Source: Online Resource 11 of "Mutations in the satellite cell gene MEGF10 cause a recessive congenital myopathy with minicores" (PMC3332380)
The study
The authors look for the genetic basis of an unclassified inherited muscle disease in a family, and study the candidate gene MEGF10 by knocking down its zebrafish counterpart, megf10, with four splice-blocking antisense morpholinos (MO1 to MO4) at several doses. Fish are examined for body shape, hatching, swimming, response to touch and muscle organisation.

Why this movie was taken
It is one of a set of motility recordings at 4 days post-fertilization. This one shows a zebrafish injected with 3 ng of MO2, which targets the intron 5-exon 6 splice acceptor junction. Companion movies show uninjected wild-type fish, fish injected with a standard control morpholino, and fish given other megf10 morpholinos or doses. Single greyscale view with no fluorescent marker; the fish is the dark object, and it is touched during the recording. The paper does not name the instrument that appears in the field. Frame interval and scale are not given.

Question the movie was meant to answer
What is the body shape of this fish, and how does it move, both on its own and when touched?

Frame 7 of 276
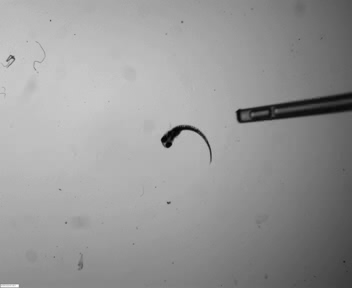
The system is the swimming apparatus of a 4-day zebrafish larva: segmented trunk muscle on either side of the notochord, driven by spinal motor circuits. Normally the notochord keeps the body straight, left and right myotomes contract alternately to swim, and touch excites sensory neurons in the skin. These recruit hindbrain and spinal circuits for a fast body bend followed by swimming.

This larva received MO2, which should disturb splicing of megf10. In mammals, MEGF10 is a transmembrane protein of muscle satellite cells that influences myoblast proliferation and differentiation, so losing it could plausibly weaken or disorganise trunk muscle. Spontaneous movement tests the motor system's own output; touch tests the whole path from skin to muscle.

At this moment the larva has hatched and has a distinct head with two pigmented eyes, but its trunk and tail sweep round in one continuous arc, so the tail tip points well away from the body's initial line. The probe is still clear of the fish, so contact is not producing this posture now. One frame cannot separate a fixed axial curvature from an active one-sided contraction; if the arc persists at rest and through movement, a structural defect becomes more likely.

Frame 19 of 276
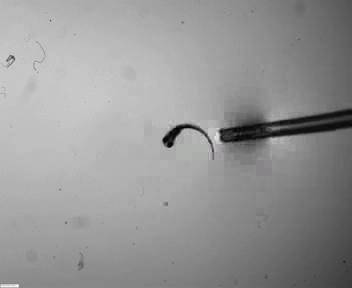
The larva shows no visible motor response as the probe comes up beside its tail. Its trunk and tail keep the same one-sided arc in every view, with no reversal of the bend, no tighter coil and no alternating tail beat. The whole body shifts only slightly, first toward the probe and then back. The arc keeps its shape throughout, and a loose particle near the fish also moves in the direction of the return, so water pushed by the probe probably carried the fish passively.

A swimming contraction would be brief and would release, so the persistence of the arc shifts the balance toward a fixed axial curvature. A sustained one-sided contraction is not excluded, and neither is a movement too fast for these frames.

The probe is now very close to the tail, but clear contact is not visible. This stillness therefore says little yet about touch sensation; it shows only that the approach and its water movement did not trigger a visible escape.

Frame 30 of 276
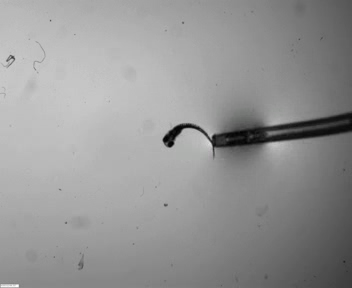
The larva is now almost certainly being touched on the tail, and no escape has begun in the one moment of contact captured. The tail yields where the probe meets it: the outer side of the arc flattens and a kink forms there, while the head and front of the trunk stay in place. Because the bend is confined to the contact point, it is probably passive deformation rather than muscle contraction.

In normal larvae of this age, skin sensory neurons (Rohon-Beard or dorsal root ganglion cells) relay a tail touch to spinal and hindbrain circuits, and a body bend follows within tens of milliseconds; tail flips starting within 25 ms of the stimulus are scored as escapes in larvae (PMC6449028). The unchanging picture during contact is a single view held over several frames, so it does not show a larva staying still under a lasting touch. A failed or late response cannot yet be claimed, and this gentle push may simply have only just landed. The tail's yielding shows the arc is flexible, so its return after release would be informative.

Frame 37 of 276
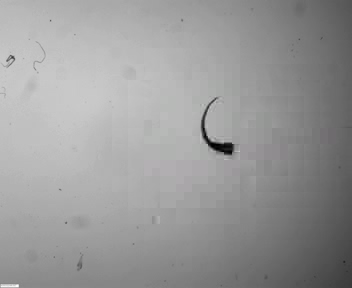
The larva has probably just answered the tail touch with a contraction of its own, since the view straight after contact already shows it moved and beating. Its trunk has shifted by more than half a body length toward the probe, whose tip now lies over or beside its head, with the trunk arched and the tail blurred. The probe's tip has moved only slightly, and the other way, and a loose particle has drifted away from the probe too, so neither a simple push nor a shared current explains the shift easily. Dragging between views cannot be excluded. The fish next appears clear of the probe and still, with its head turned by more than a right angle; the turn itself is not resolved.

The tail kink has gone, and the smooth arc has returned, still curving to the same side of the head-to-tail line despite the large reorientation. This supports a flexible body with a built-in axial curvature, probably in the notochord or myotomes, although sustained one-sided contraction remains possible. The larva stays within about a body length of where it began, so no sustained swimming is evident.

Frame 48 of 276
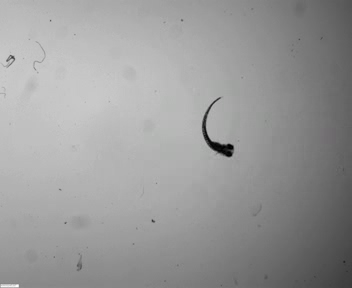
The larva is back at rest, with no swimming or tail beat following the touch and turn. The probe is out of view, yet trunk and tail hold the same one-sided arc, so neither contact nor a brief escape bend maintains it. Together with its recovery after being deformed, this makes a built-in curvature the better explanation, although prolonged one-sided muscle tone cannot be ruled out.

Both eyes now show clearly on either side of the head, so the head is seen from above or below, and the body appears to bend sideways rather than up or down, unless the trunk is twisted relative to the head. A lateral curve could reflect unequal left and right myotomes or a bent notochord; neither can be distinguished here. A slight change in head angle coincides with the image sharpening, so it is not reliable evidence of movement. In normal larvae, touch usually triggers a bend and then swimming away; no such swim is visible here.

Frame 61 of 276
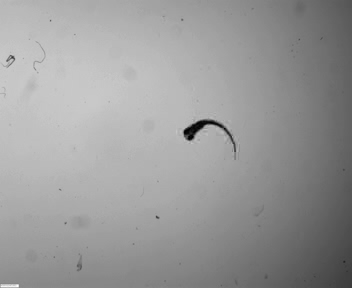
The larva now moves under its own power: with no probe in view, it swings its head to face roughly the opposite way and beats its tail. The tail first blurs into several overlapping positions, fanning between a straighter and a tighter bend. Later the blur narrows to a crossing point near the tip, as expected of an undulating tail, and the head blurs from side to side. Spinal motor circuits and trunk muscle therefore produce rapid, probably alternating contractions, which makes an active turn at the earlier touch more believable. Whether this bout is spontaneous or a delayed response to touch is unclear.

The beats ride on the arc without visibly reversing it, and the same side stays concave in the sharp view at the end. This favours a built-in axial curvature over sustained contraction. The main turn falls between views, so its direction is unknown. The larva mostly pivots in place, probably because the bent body turns thrust into rotation; weak muscle could add to this.

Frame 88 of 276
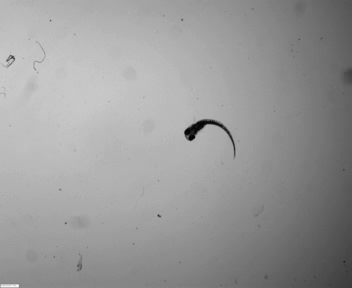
The larva is quiescent again: the swimming bout has ended, and no further tail beat, coil or turn is visible. Because larval zebrafish of this age normally swim in short bouts separated by rest, this pause alone does not indicate a motor defect. The bout's failure to carry the fish away remains the more unusual feature.

With no beating under way, trunk and tail keep the same arc, with the same side concave and no detectable slackening or tightening. A bend held by muscle would be expected to vary as activity changes, so this further supports a built-in curvature of the notochord or myotomes, though steady one-sided tone cannot be formally excluded.

What appears to be the probe is just returning at the edge of the field, well clear of the fish. The larva has not reacted to it, so this rest gives a useful baseline for the next touch.

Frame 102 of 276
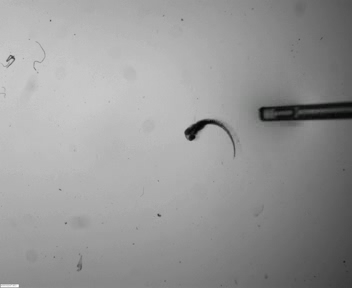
The larva makes no turn, coil or resolved tail beat as the probe returns, but the water begins to carry it. The probe stops short of the tail, so the skin's touch neurons have not yet been tested again. Shading appears around its tip as it comes to rest, suggesting that it has just entered the water. In that same view a faint second outline of trunk and head appears, shifted by less than a tenth of a body length toward the probe beside the stronger one. The fish was therefore probably displaced during the exposure; because the whole body moves together with its bend unchanged, suction from the probe explains this better than a tail beat.

Such flow could reach the hair cells of the lateral line, yet no escape is visible. This silence is weak evidence of a defect: the stimulus may be too small, and vision is still maturing in zebrafish between 3 and 5 days (PMC3530609), so visually triggered escape may not be reliable. The unchanged arc adds modestly to the case for a built-in curvature.

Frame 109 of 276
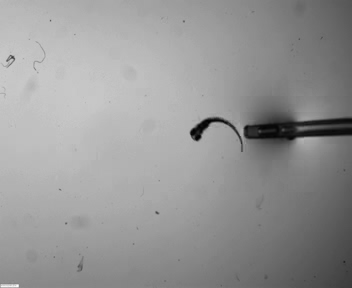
The larva is still quiescent; its displacement is best explained by the water carrying it rather than by swimming. It completes the drift that began as the probe entered the water: the whole fish has shifted by about a tenth of a body length toward the probe and rotated by several degrees, the tail moving most, while the arc keeps nearly the same shape. Loose particles shift at the same step, as the shading around the probe deepens, so the probe probably drew in water as it dipped into the surface.

Flow like this can excite lateral-line hair cells, yet no escape bend or tail beat follows, although a very brief response between views could be missed. The larva then stays almost still as the probe closes on the outer side of the tail. A narrow gap seems to remain and the tail shows no clear dent, so touch-sensing neurons in the skin have probably not been directly retested. The straightened look of the tail tip coincides with image blockiness and is not reliable evidence of muscle action.

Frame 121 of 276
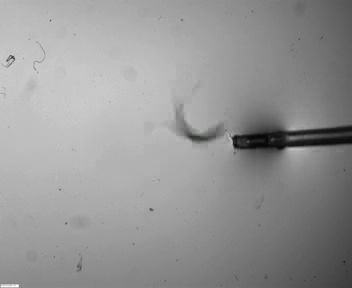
The larva now responds to touch with a fast movement of its own, so skin sensation, central relay and trunk muscle are at least partly working. The probe first lands on the tail near its tip, bending it locally while the head stays in place. In the very next view the whole body has smeared into a broad U with faint side branches. The probe moves only a little and, like the nearby particles, stays nearly sharp, so dragging or water flow cannot easily explain this blur; rapid muscle contraction can.

The broad end of the blur, nearer the probe, is probably the head, and the thin, fanned end the beating tail. Read this way, the fish has swung round by well over a right angle with the same side still concave, so the beat rides on the standing arc rather than reversing it. Response delay cannot be measured, because contact is caught in one view, held over several frames, and the interval is unknown. The sequence, contact and then movement in the next view, matches the first touch, so that turn too was probably touch-evoked. Whether swimming away follows is still unresolved.

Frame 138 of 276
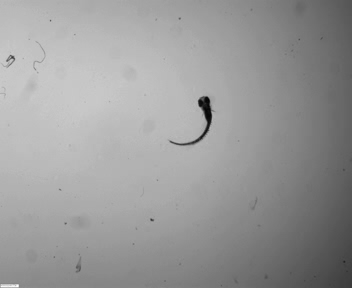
The touch response has ended with the larva at rest close to where it was touched, so the contraction turned the body without carrying it away. The whole-body blur gives way to a sharp, still fish once the probe has gone, and from then on no turn, coil or tail beat is visible. The end of the bout falls in a jump between views. Nearby particles have shifted too, so water from the withdrawing probe may have set part of the final position, and a brief swim out and back cannot be excluded.

The arc returns with the same side concave, and the head has swung somewhat further toward that side since the blur. Sensory and motor pathways evidently work, and poor escape probably reflects built-in curvature converting thrust into rotation. Weak myotomes could contribute, but muscle force is not measured here.

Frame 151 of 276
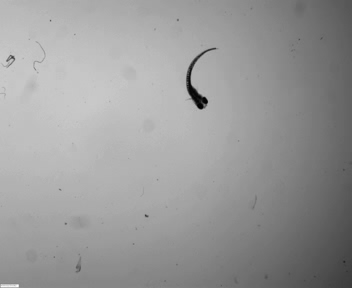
The larva now swims without being touched: with no probe in view, it goes from rest into a vigorous bout and ends facing roughly the opposite way. The whole body first smears into a broad C. The head and front trunk then become fairly distinct while the tail still fans, so the beating has probably become confined to the tail before the fish comes to rest. Spinal circuits can therefore generate bouts without immediate touch, although lingering arousal or water movement from the last one may have contributed.

The trunk and tail open somewhat during the beat, then return to the arc with the same side concave. Muscle on the convex side probably straightens the body partly, and the body springs back when activity stops, as expected of a built-in curvature. The head ends near where it began while the tail has swung to its other side, and the last visible rotation is toward the concave side. This strengthens the view that the curvature biases thrust into turning; weak myotomes remain untested.

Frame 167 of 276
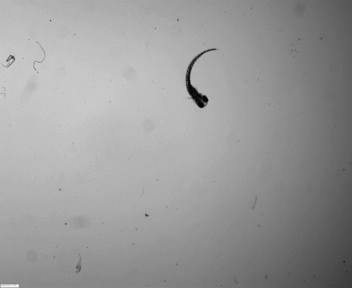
The larva is resting between bouts. No tail beat, coil or turn is visible after the last swim, so its spinal motor circuits have probably fallen quiet again. This second untouched bout followed by stillness fits the intermittent swimming normal at this age, so the pause itself is not a sign of muscle failure. The fish shifts only very slightly and a nearby particle drifts too, so residual water movement probably accounts for that.

The arc keeps the same depth and concave side throughout the rest, as it did after each earlier bout, which again favours a built-in curvature over active bending. A thin projection behind the head on the convex side, probably a pectoral fin, also holds its position with no visible beat. Faint segmental banding along the trunk suggests that myotomes have formed, but pigment could contribute, and fibre organisation cannot be judged at this resolution.

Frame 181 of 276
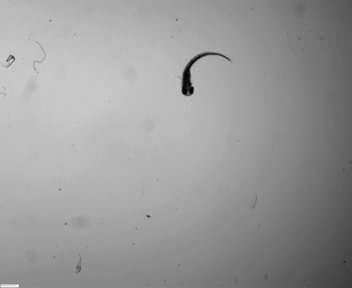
The larva swims again and once more turns without travelling, the third such bout seen without contact. From rest it blurs into a broad U, with the thick head end swung by more than a right angle and the thin tail fanning. It is then still, its head only modestly turned from its starting direction and within a body length of where it began. The first swing fits a turn toward the concave side; whether it then circled onward or swung back is hidden by a jump between views. The beating is caught in only one view, so bout length cannot be judged.

The probe comes in at the edge of the field as the bout is seen, more than a body length away, and withdraws by the end. A spontaneous bout or a response to its water movement is therefore more likely than touch, although brief contact between views could be missed.

The arc again recovers nearly the same total bend on the same side. This supports built-in curvature biasing thrust into rotation, with muscle still able to beat rapidly.

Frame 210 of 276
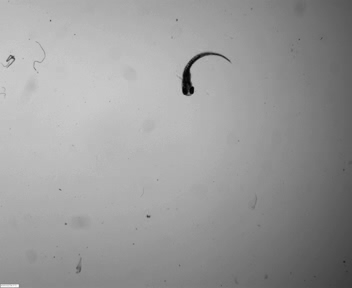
The larva stays quiescent throughout this interval, so its spinal circuits have probably stopped driving the trunk muscle after the last bout. No turn, coil or tail beat is visible, and the head and tail tip hold their positions. The probe is no longer in view, so nothing is testing touch now. Such pauses are normal between swim bouts at this age, although a beat falling between views could be missed.

The arc neither slackens nor deepens over this long rest, again favouring built-in curvature of the notochord or myotomes over muscle contraction, without excluding steady one-sided tone. The probable pectoral fin on the convex side stays extended with no resolved beat. The slightly clearer outline of the eyes and trunk comes with image sharpening rather than movement. Resting shape alone says nothing new about muscle strength.

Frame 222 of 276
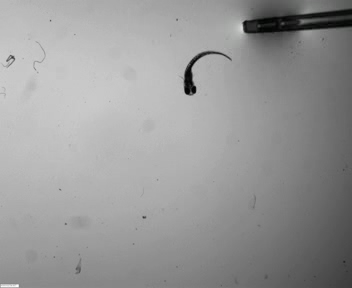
The larva stays quiescent as the probe returns, and the water carries it rather than its own muscle. The whole fish steps slightly toward the probe when it appears, then steps most of the way back as the probe advances. A loose particle well away from the fish moves in the same directions at the same steps, and head, trunk and tail travel together with almost no change in heading, as expected of passive drift.

This flow could deflect lateral-line hair cells, yet no turn or tail beat follows; the stimulus may be below the escape threshold, or a brief twitch may fall between views. The probe stops within about half a body length of the tail tip, with a clear gap, so the skin's touch neurons are not yet tested.

The arc is carried along without opening or tightening, behaving like a body with a set curvature. That agrees with earlier rests but cannot separate a bent notochord from unequal myotomes.

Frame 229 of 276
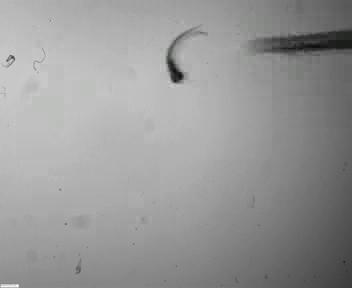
The larva answers its third tail contact with an active tail beat, so the pathway from skin to spinal circuits to trunk muscle works again. The probe first reaches the tail tip, where contact looks likely although the tail is not dented; in that single view the fish has only drifted very slightly with a nearby particle. In the next view the whole body has shifted by about a quarter of its length away from where the probe had touched, and the tail end blurs into two tips. Distant particles stay nearly in place and the tail end changes shape, so muscle contraction explains this better than flow alone, though the withdrawing probe may have added a push or wake.

The head has tilted toward the concave side, but the trunk keeps close to its resting curve; only the tail end fans, one tip straighter than at rest. The beat therefore seems confined to the hind body, riding on the built-in curve. The start falls between views and the frame interval is unknown, so neither delay nor initial bend direction can be judged. Whether real travel follows remains open.

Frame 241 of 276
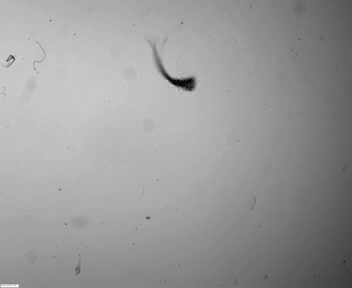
The larva's touch response ends without real travel, which settles the question left open last time. The beating tail comes to rest as one sharp arc, with the head almost exactly where it was during the beat, so the response moved the fish only about a quarter of its length. The resting trunk lies almost exactly on its outline during the beat, and only the fanned tail end has settled, so this weak bout never unbent the front of the body.

After a short rest, the larva starts another bout with no probe in view, either spontaneous or from lingering arousal. The head swings by roughly 60 degrees toward the concave side, the trunk opens, and the tail blurs into two tips. One tip seems to flick toward the convex side, suggesting that muscle can briefly reverse the bend near the tail end while the front trunk stays curved. Left and right myotomes therefore probably both contract, and the standing bend again turns much of their thrust into rotation. Muscle strength remains unmeasured, and this bout's outcome is not yet visible.

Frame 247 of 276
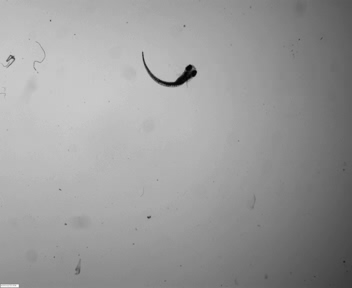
The larva ends this bout without travelling, as in the earlier ones. The fanning tail gives way to a sharp, resting arc, and the head stays within a small fraction of a body length of where it was during the beat.

The head now points roughly 40 degrees further toward the concave side, while the tail keeps nearly the same direction. Much of this late change is therefore the trunk bending back rather than the whole fish rotating. The convex-side myotomes probably stop pulling, letting a body opened by swimming recoil to its built-in curve, although a final concave-side contraction could add to it.

The two tail tips in the blur probably mark the ends of the left-right stroke, where the tail lingers longest, which fits alternating contraction. That blur hardly changes before the jump to rest, so neither beat rate nor bout length can be read. Faint projections on both sides behind the head are probably the paired pectoral fins.

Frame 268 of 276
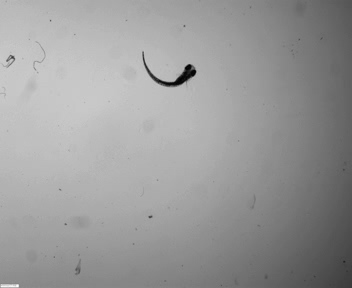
The larva stays quiescent after its last bout, with no resolved tail beat, coil or turn and no probe in view. The recoil to the arc was therefore essentially complete when the bout stopped. Head and tail tip now shift by only about a hundredth of a body length, too little to tell slow muscle relaxation from drift; a loose particle elsewhere also creeps slightly.

The trunk and tail again rest with the same side concave, bent through well over 90 degrees. This shape has now returned after every touch-evoked and untouched bout, so built-in curvature remains the best explanation, although steady one-sided tone is not excluded. This fish can sense touch and beat its tail, but its bouts mostly turn it in place.

Whether the curve begins in the notochord or myotomes, whether the muscle is weak, and whether megf10 loss is responsible cannot be decided from this larva alone. The control-injected and other-morpholino fish are needed for that last question.

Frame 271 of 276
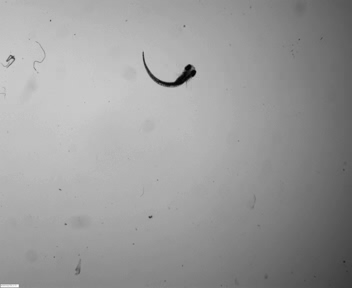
The larva stays quiescent over these few frames: head, trunk, tail tip and the probable pectoral fins all hold their positions, with no beat, coil or turn and no probe in view. Its spinal motor circuits are therefore probably still silent between bouts, a pause that is normal at this age and says nothing new about muscle strength.

The arc keeps the same depth and concave side, and the tiny shift seen over the previous interval has not continued. The body thus appears to have settled at its resting shape, rather than still relaxing slowly after the last bout. That fits a built-in curvature of the notochord or myotomes, but so short a rest adds little to the longer ones before it, and steady one-sided tone still cannot be excluded.

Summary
A 4-day zebrafish swims when spinal circuits contract left and right trunk myotomes alternately; skin sensory neurons can trigger this after touch. This MO2-injected larva rests in a deep one-sided arc (frame 7). The first tail touch dented the tail (about frame 30), and the next view showed the fish shifted with a blurred tail and then turned (by 37), probably a touch response. It beat its tail with no probe in view (by 61), rested (88), was carried slightly by water as the probe entered (102–109), responded to touch with a fast whole-body movement (by 121) and stopped near the contact site (138). Further bouts without visible contact came by 151, 181 and 241, and a weaker response to a third contact by 229, in which only the tail end opened. Long rests separated them (167, 210, 268–271). The trunk partly opened in several untouched bouts, then returned to the same concave side, probably by elastic recoil of a built-in curvature. Muscle can therefore beat rapidly, but the bent body mostly turned in place. Times are frame numbers because the interval is unknown, and the picture shows a new view only once every six frames.

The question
Body shape is answered clearly: the larva is strongly curved to one side, through roughly 110 to 145 degrees at rest, with the same side concave every time (7, 61, 138, 222, 271). Movement is answered partly. The larva moves without visible contact (61, 151, 181, 241), and each of three tail contacts was followed by movement in the next view (37, 121, 229; the first less certain). It mainly pivots; from the first to the last frame shown its head ends only about one body length away. In the companion movies, uninjected and control-injected larvae lie straight and, once touched on the tail, swim off between one view and the next or two; a larva given 6 ng of MO2 is also curved and mostly spins, while one given 3 ng of MO1 has only a slightly bent tail tip and later swims away. Curvature and poor travel therefore go with this morpholino rather than with injection alone. Response delay, beat rate and muscle force cannot be read, because bouts blur and jump between views. Single fish cannot separate megf10 loss from off-target effects of the morpholino.

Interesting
1. The curve appears lateral, since both eyes show while the body bends sideways. It could reflect unequal left and right myotomes or a bent notochord. I am fairly sure of the curve, less of its plane, because the trunk may be twisted. Side views, notochord imaging and birefringence of each side's muscle would test this, as would checking whether the arc relaxes under anaesthetic.

2. The smaller turns that can be followed between views swing the head toward the concave side (138, 151, 241, 247), suggesting that body shape, rather than weak muscle alone, limits travel. I am moderately sure; the largest turns fall between views, so their direction is unknown. High-speed tracking across larvae with different curvature, together with muscle force measurements, could separate the two.

3. Touch sensing seems better preserved than escape. The uninjected larva also stays in place in two successive views with the probe against its tail before it leaves, so this larva shows no obviously slower reaction; what differs is that its beats do not carry it away. I am moderately sure, since contact strength varied and views are sparse. Repeated calibrated touches with high-speed video in control-injected and morphant fish would test whether any sensory delay exists.

